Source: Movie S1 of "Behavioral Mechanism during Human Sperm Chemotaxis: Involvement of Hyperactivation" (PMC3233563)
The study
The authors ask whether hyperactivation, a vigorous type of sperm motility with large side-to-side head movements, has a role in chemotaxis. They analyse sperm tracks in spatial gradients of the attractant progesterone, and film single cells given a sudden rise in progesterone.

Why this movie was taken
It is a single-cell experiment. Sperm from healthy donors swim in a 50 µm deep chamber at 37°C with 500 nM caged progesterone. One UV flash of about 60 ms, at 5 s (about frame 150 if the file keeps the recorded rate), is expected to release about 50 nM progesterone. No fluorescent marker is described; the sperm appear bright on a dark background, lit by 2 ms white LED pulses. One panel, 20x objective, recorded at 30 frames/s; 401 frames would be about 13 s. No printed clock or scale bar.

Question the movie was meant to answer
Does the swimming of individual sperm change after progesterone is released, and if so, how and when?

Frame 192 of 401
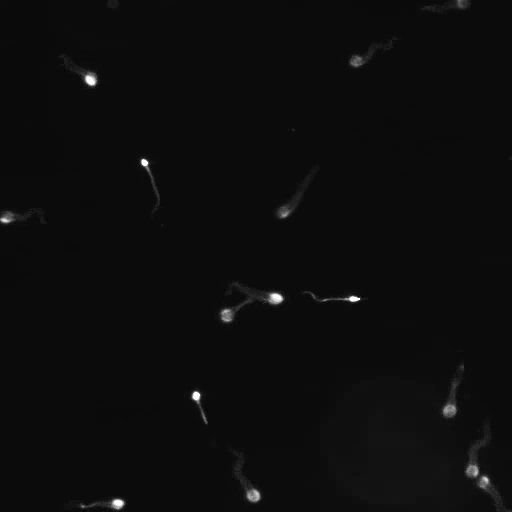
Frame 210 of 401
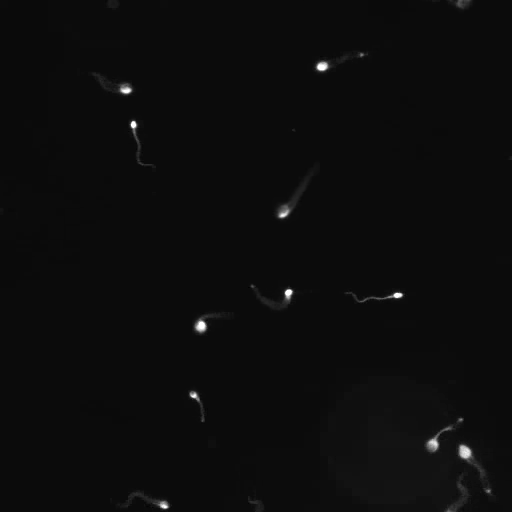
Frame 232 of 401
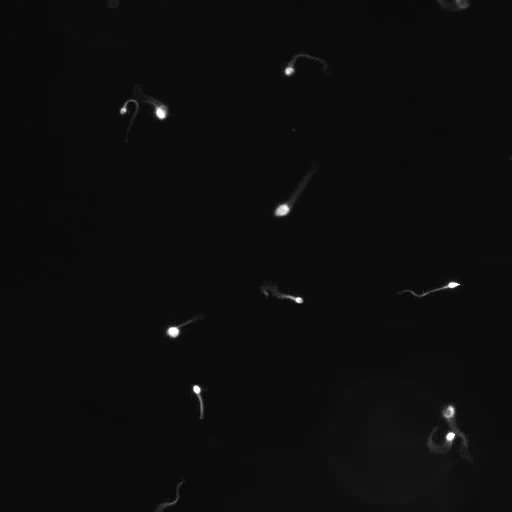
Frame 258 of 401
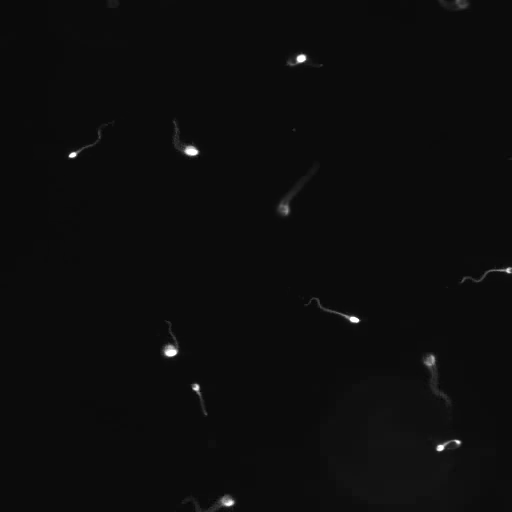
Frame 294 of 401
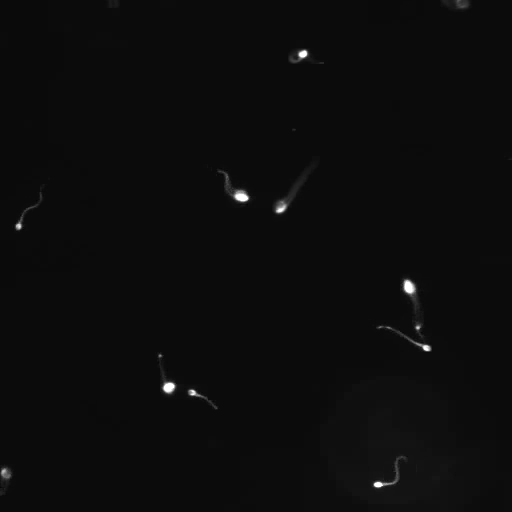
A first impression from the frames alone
Several responders seem to change depth, from blurred to sharp focus, around the time they bend strongly. Seen: the central, lower-right and upper-right swimmers have large blurred heads until about frame 195, then small sharp heads and crisp tails from about frames 206-241. The leftward swimmer sharpens only near frame 321. The right-hand upward swimmer (no response) and the upper-left swimmer (turned) stay blurred, so a global refocus does not explain it. Inference: asymmetric beating may lift cells off one wall and carry them across the 50 µm chamber, making escape from the surface part of the response. In other work, hyperactivated sperm leave surfaces more readily. The notes did not link depth change to response.

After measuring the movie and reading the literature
Some sperm change depth as they turn
In one movie, all four blurred sperm that bent strongly or stopped after the progesterone flash later came into focus while fixed specks showed steady focus, but in only two did this go with the bend, their earlier blur came from a refocus before the flash, and there is no control.

Tests this claim needs but that cannot be run: a flash without caged progesterone, a depth calibration, and a longer record of unstimulated cells at fixed focus. There is one movie. The progesterone dependence and the mechanism are therefore untested.

The first reader saw several sperm go from blurred to sharp around their bends. I asked whether the microscope had moved. It had, but earlier: fixed specks show the focus shifting between about frames 95 and 135 and steady afterwards, while the flash is at frames 167-169. Around frames 118-126 many swimmers blur together and two sharpen. The blur from which the responders emerge was thus created by the operator.

After frame 136 sharpening is real movement in depth or tilt. Using the paper's numbering, 4 of 4 blurred cells that hyperactivated or arrested later sharpened (#1, #2, #6, #7), against 0 of 2 other blurred swimmers followed as long (#4 and an upward swimmer), p = 0.067. Two further non-responders left too early to count.

Timing is weaker. In #7 the head shrinks from 9.0 to 7.5 px as the J-bend forms at frames 205-206, and in #2 the tail passes through focus before the head during the bend. So bend and depth change coincide in 2 of 4. In #1 the tail starts to sharpen before the arrest; in #6 sharpening comes about a hundred frames after its first bends. By a strict sustained-change test only #7 passes soon after its bend (frame 222); #2, #6 and #1 pass at 264, 330 and 338, the first of these delayed by excluded overlaps. Cell #9 bends and pauses without any depth change, so 4 of the 5 strong responders changed depth. A late cell briefly sharpens and blurs again, which shows depth also wanders.

The best reading is modest: in at least two cells a strong bend probably tilted a swimmer and sent it to another depth. Crossing the 50 µm chamber is not shown; the defocused speck suggests about 13 µm if the stated aperture was fully used.

The paper plots X-Y tracks only and does not mention depth. Hyperactivated sperm leaving walls is known from simulation and from bull sperm, while human sperm hyperactivated with progesterone were reported still to follow surfaces, which argues against a general escape. What remains new is four cells in one movie: a lead for 3D tracking with a mock flash, and a caution that 2D tracks may miss motion in depth.

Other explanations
1) Global refocus during frames 195-355: excluded, specks constant and #4 and the upward swimmer stay blurred. Under 3%. A refocus at about 95-135 does explain why the cells were blurred beforehand (seen).
2) Chance changes of depth unrelated to the bend. For: #1 and #6 timing, the late cell that sharpens and blurs without stable change, only about one second of fixed focus before the flash. Against: no free swimmer without a strong event made a sustained change (0 of 2 blurred and followed long). About 35% as the main explanation across the four, not excluded.
3) Head tilt or roll only. Contributes at frames 205-215, but #7 and #2 later swim sharp in head and tail. About 10% as a full account.
4) Sinking or sticking of arrested cells. Possible for #1, stopped from about frame 250; #7 and #2 swim on. About 10%.
5) Swapped identities at crossings. My linker did swap at crossings and I joined segments by hand; the joined paths agree with Figure 3 tracks #2, #6, #7. About 5%.
6) UV or heat rather than progesterone: untestable here.

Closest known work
Nearest opened: PMC5134015 (passages), simulations with a human sperm head in which a detached hyperactivated cell swims more than 300 µm from the wall and later returns. Same idea; a model, no progesterone step.
PMC13187331 (passages): caffeine-treated bull sperm stay near a sidewall on average 13.8 s and then scatter away, while progressive sperm follow it. Same direction; other species, drug and lateral walls.
PMC6237856 (passages): human sperm hyperactivated with PROGESTERONE still followed surfaces, as did ram sperm. This is direct evidence against a general escape; it used bulk progesterone and side walls, not a sudden rise.
PMC8249298 (passages): non-planar beat of human sperm near a surface by holography; nothing found there on progesterone or hyperactivation.
PMC8319204 (opening of abstract only): multifocal 3D tracking that could test this.
Left as new: depth change in single human sperm, timed against a progesterone step, in 4 cells of one movie. Not found in 8 searches of open papers; a limited search.

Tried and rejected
Tail width is unreliable where cells curl or overlap (#2 at frames 246-320 reads 13-14 px although visibly sharp), so head size was used. The head measure detects the known refocus (#3 6.0 -> 9.5, #8 6.2 -> 10.5), so it can see a change in negatives. The strict sustained-change test confirmed which cells changed (4/4 against none elsewhere) but not tight timing: only #7 passes soon after its bend. The test did not register the late cell's brief sharpening, so it can miss short excursions. Depth calibration was impossible because focus travel is not recorded. 'Opposite wall' and 'escape from the surface' were rejected as unproven.

